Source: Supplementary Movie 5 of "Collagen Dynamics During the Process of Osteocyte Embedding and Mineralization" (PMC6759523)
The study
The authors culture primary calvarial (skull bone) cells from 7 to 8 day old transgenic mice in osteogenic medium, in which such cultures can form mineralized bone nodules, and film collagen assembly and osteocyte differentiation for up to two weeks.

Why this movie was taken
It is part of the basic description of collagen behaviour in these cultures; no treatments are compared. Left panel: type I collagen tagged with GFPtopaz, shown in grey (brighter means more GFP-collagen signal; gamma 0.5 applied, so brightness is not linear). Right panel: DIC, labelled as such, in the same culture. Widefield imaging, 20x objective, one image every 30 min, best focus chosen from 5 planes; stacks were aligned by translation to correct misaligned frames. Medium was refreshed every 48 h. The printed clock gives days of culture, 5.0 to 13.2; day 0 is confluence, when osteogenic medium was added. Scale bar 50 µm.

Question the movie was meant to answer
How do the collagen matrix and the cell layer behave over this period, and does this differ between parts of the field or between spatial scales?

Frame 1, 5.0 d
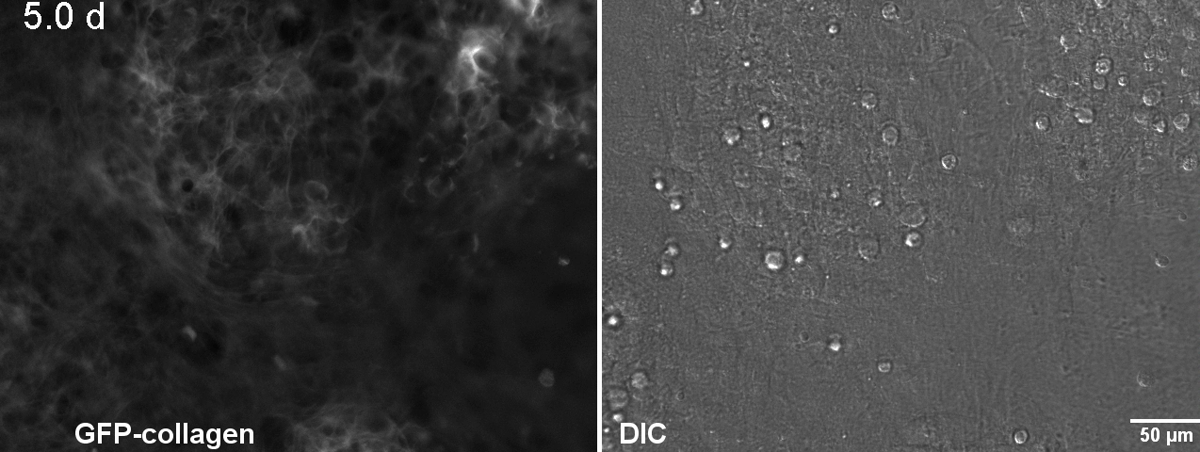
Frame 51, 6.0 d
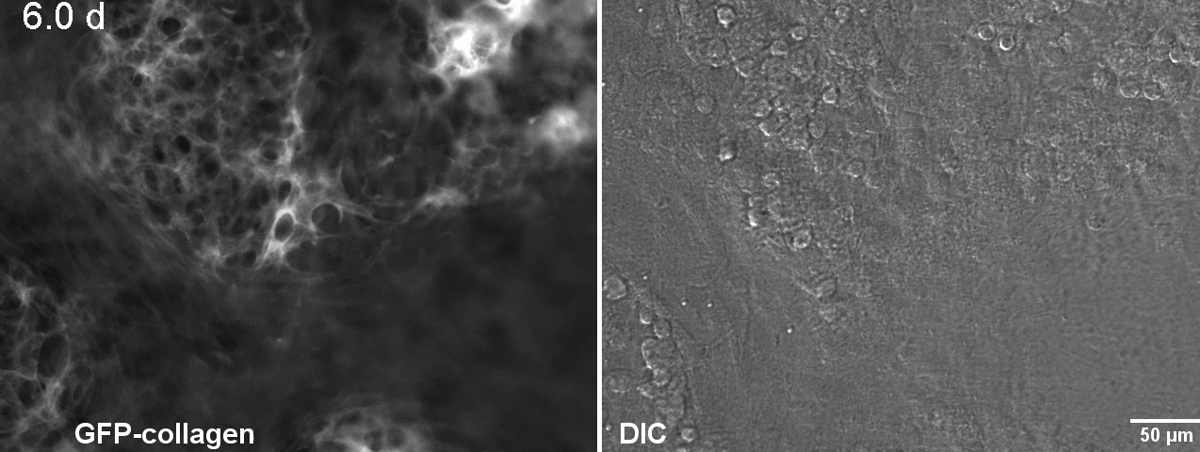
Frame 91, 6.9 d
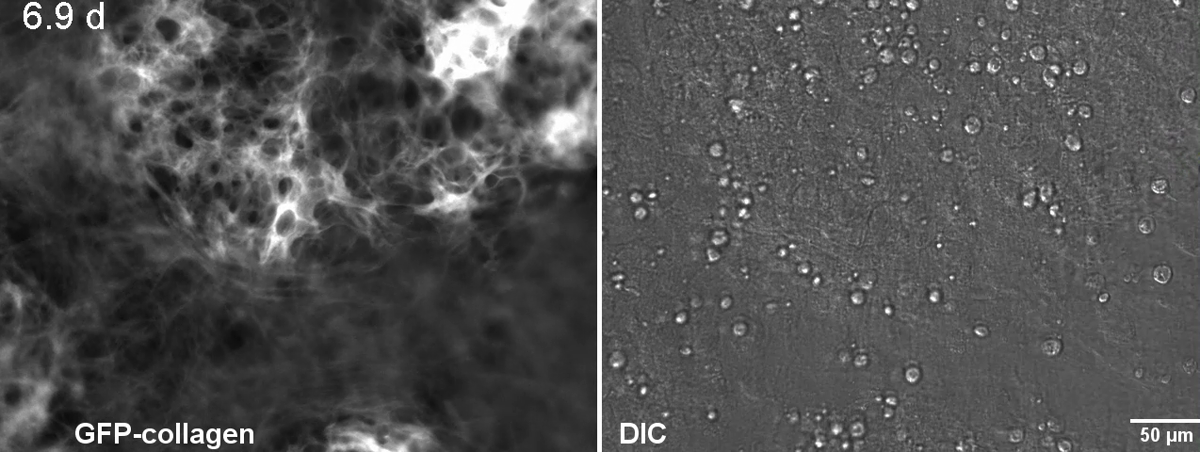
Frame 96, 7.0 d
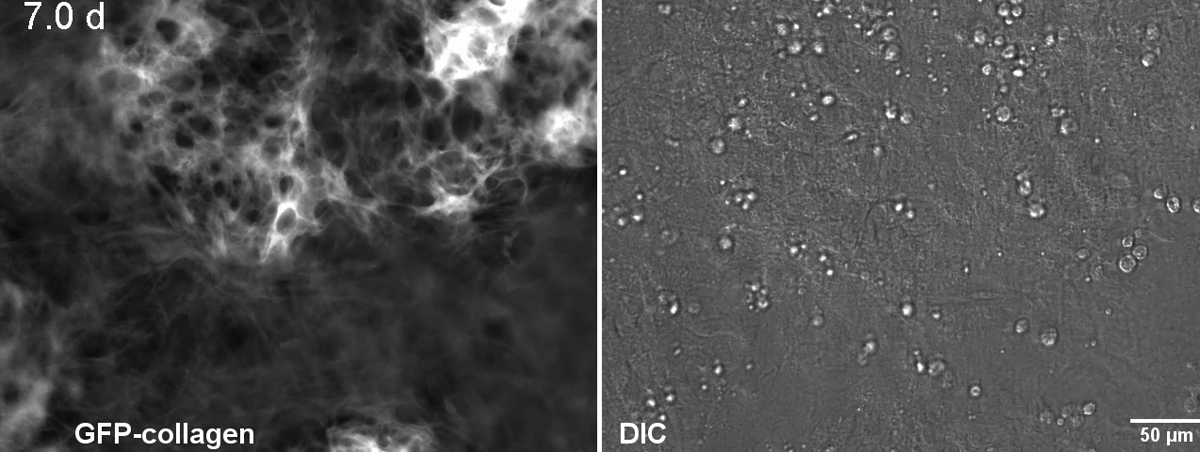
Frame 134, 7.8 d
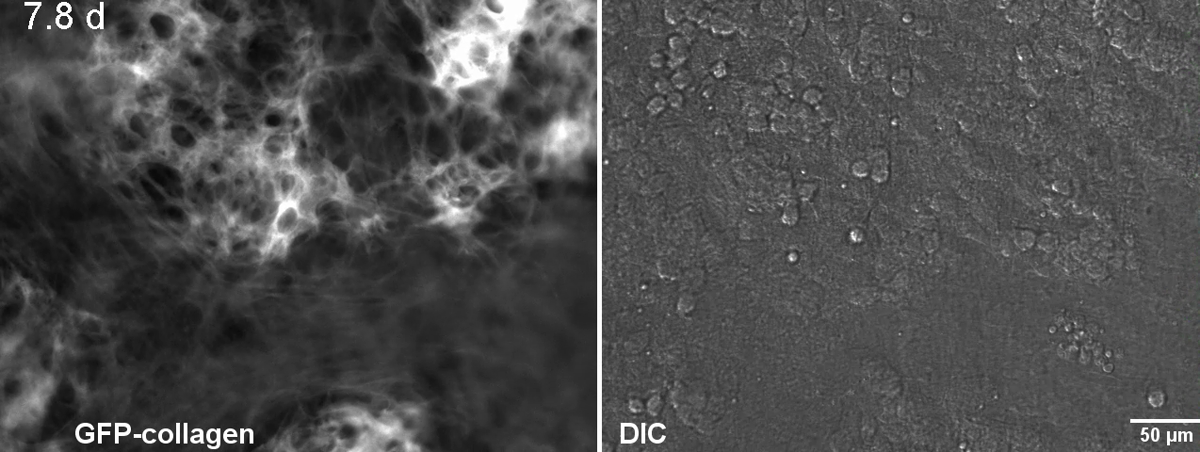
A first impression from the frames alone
Cells over dense collagen round up in repeated pulses, about half a day to a day after each reset. Rounded outlines crowd collagen-rich areas at about 5.7-6.2, 7.4-7.8, 9.4-9.7 and 11.3-11.9 d, and start again at 13.1-13.2 d. Between pulses the layer looks almost flat, and the collagen-poor zone stays mostly bare. The many scattered loose bodies at 5.0 d would fit an earlier reset just before filming, making five cycles, but this is inferred. At 12.0 and 13.2 d some cells become round where faint outlines already lay, which favours rounding in place. Serum-driven contraction, partly synchronised division or detachment are candidates. A repeated change in focal height as the patches contract could also reveal existing cells.

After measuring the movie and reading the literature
Bone-nodule cells round up after some feeds
In cultures of bone-forming cells, cells over collagen-rich patches became round and raised about half a day after an inferred medium change and later flattened again, clearly after two feeds in this movie and after feeds in three of four other movies.

The tests that would settle the cause come first, and none can be run here: shifting the feeding time, leaving out serum or ascorbate, full z-stacks, and a nuclear marker. What follows is timing and appearance.

The cell layer over the bone-forming patches alternates between nearly flat and crowded with round, raised, often ruffled cells. Abrupt image jumps at frames 91-92, 188, 288 and 381 match the stated 48 h refresh and the spikes of Fig. S1A, which include one near day 4.9, just before filming.

Rounding is strong in two of five cycles. After frames 188 and 288 it peaks at 14-16 h in all three collagen-rich regions, while the collagen-poor zone stays at or below 0.021. Cycles 1 and 2 are weaker, their six regional peaks scatter from 0 to 44 h, and debris contributes; cycle 5 is cut off. The same delay appears in movie 1 (three feeds, 11.5-13.5 h) and movie 9 (one feed, 13.5 h), and by eye in one cycle of movie 10. Movie 7 does not show it. In all, 6 of 13 automated windows fall at 11-16 h; the failures are windows before the first marked feed, the debris burst at frame 92, and movie 7. The films share feeding days and may be one experiment.

In one close view faint outlines become raised cells; in another, a group flattens cell by cell. Tracks of 4 h or more are 226 of 2,562, holding 23-51% of detections, which argues against division as the main cause but does not exclude a share. GFP sharpness does not follow pulses 3 and 4, yet it jumps at feeds here and in three other movies, so refocusing stays the main rival. Detections in movie 9 overlap tdTomato about as often as chance (19.7% against 18.3%), which leaves cell identity open. Patch motion shows no significant detrended link with rounding, though the patches expanded more in pulses than in the quiet spans after them in 4 of 4 pairs, so contraction is not supported.

The source paper describes rounded, ruffled cells early in nodule formation and feed-linked steps in collagen and tdTomato. The nearest paper opened, PMC9664540, shows flat nodule osteoblasts becoming cuboidal under a GSK3beta inhibitor. What is left as new is a repeated, reversible rounding timed to ordinary feeding: a new case of a known kind, mechanism untested.

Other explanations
(1) Focus or height change uncovering round cells: about 0.2. For: best of 5 planes, no z-stack; GFP sharpness jumps at feeds in the main movie (frame 92) and in movies 1, 7 and 9, then relaxes. Against: no sharpness cycle with pulses 3 and 4; cells appear and vanish singly.
(2) Synchronised mitosis: about 0.05 as main cause. Against: 226 of 2,562 tracks last at least 4 h and hold 23-51% of detections, longer than mitotic rounding (established knowledge). Most tracks are short, so a share of divisions is not excluded.
(3) Debris or floating cells: about 0.05 for pulses 3-4, but it dominates the frame-92 reset and pre-feed signals.
(4) Death or detachment: about 0.05; flattening in place speaks against it, fate was not counted.
(5) Contraction: about 0.05-0.1. Relief against motion: raw rho -0.27, p=0.028; detrended 0.06, p=0.61; area change -0.10, p=0.42. Median area change was higher (expansion) in pulse than in the following quiet span in 4 of 4 pairs; motion was higher in pulses 2 and 3, equal in 4 and lower in 1. So patch-wide contraction during pulses is not seen, but some cyclic patch motion is possible; the test was not validated on a known contraction.

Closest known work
PMC9664540 (opened in passages): nodule osteoblasts go from cuboidal to flat with time; cuboidal ones bleb and are mobile; a GSK3beta inhibitor turns flat ones cuboidal again (0-55 h time lapse). Same: flat-to-cuboidal switching on matrix. Differs: drug trigger, no repeated cycles; feeding not linked to shape in the passages read. Left as new: repeated reversible rounding timed to ordinary feeding.
PMC6759523 (source, opened in passages): feed-linked collagen and tdTomato steps, early rounded cells; no shape cycles.
PMC9852429, PMC6069543, PMC4515588: abstracts only.

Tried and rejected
Whole-field DIC texture mixes debris with cells; a size split fails after frame 288, where the large-body count stays high instead of pulsing. Whole-field peak-picking gave 7 of 13 windows outside 11-16 h: movie 1 first (39.5 h), movie 9 first (40 h), movie 5 first (42 h) and frame 92 (4 h), movie 7 all three (9.5, 44, 17 h). GFP motion and area change gave no significant detrended association. tdTomato overlap gave no enrichment. Movie 10's first cycle is not a clean pulse. No duplicated frames. Six searches of titles and abstracts found no feed-linked rounding.

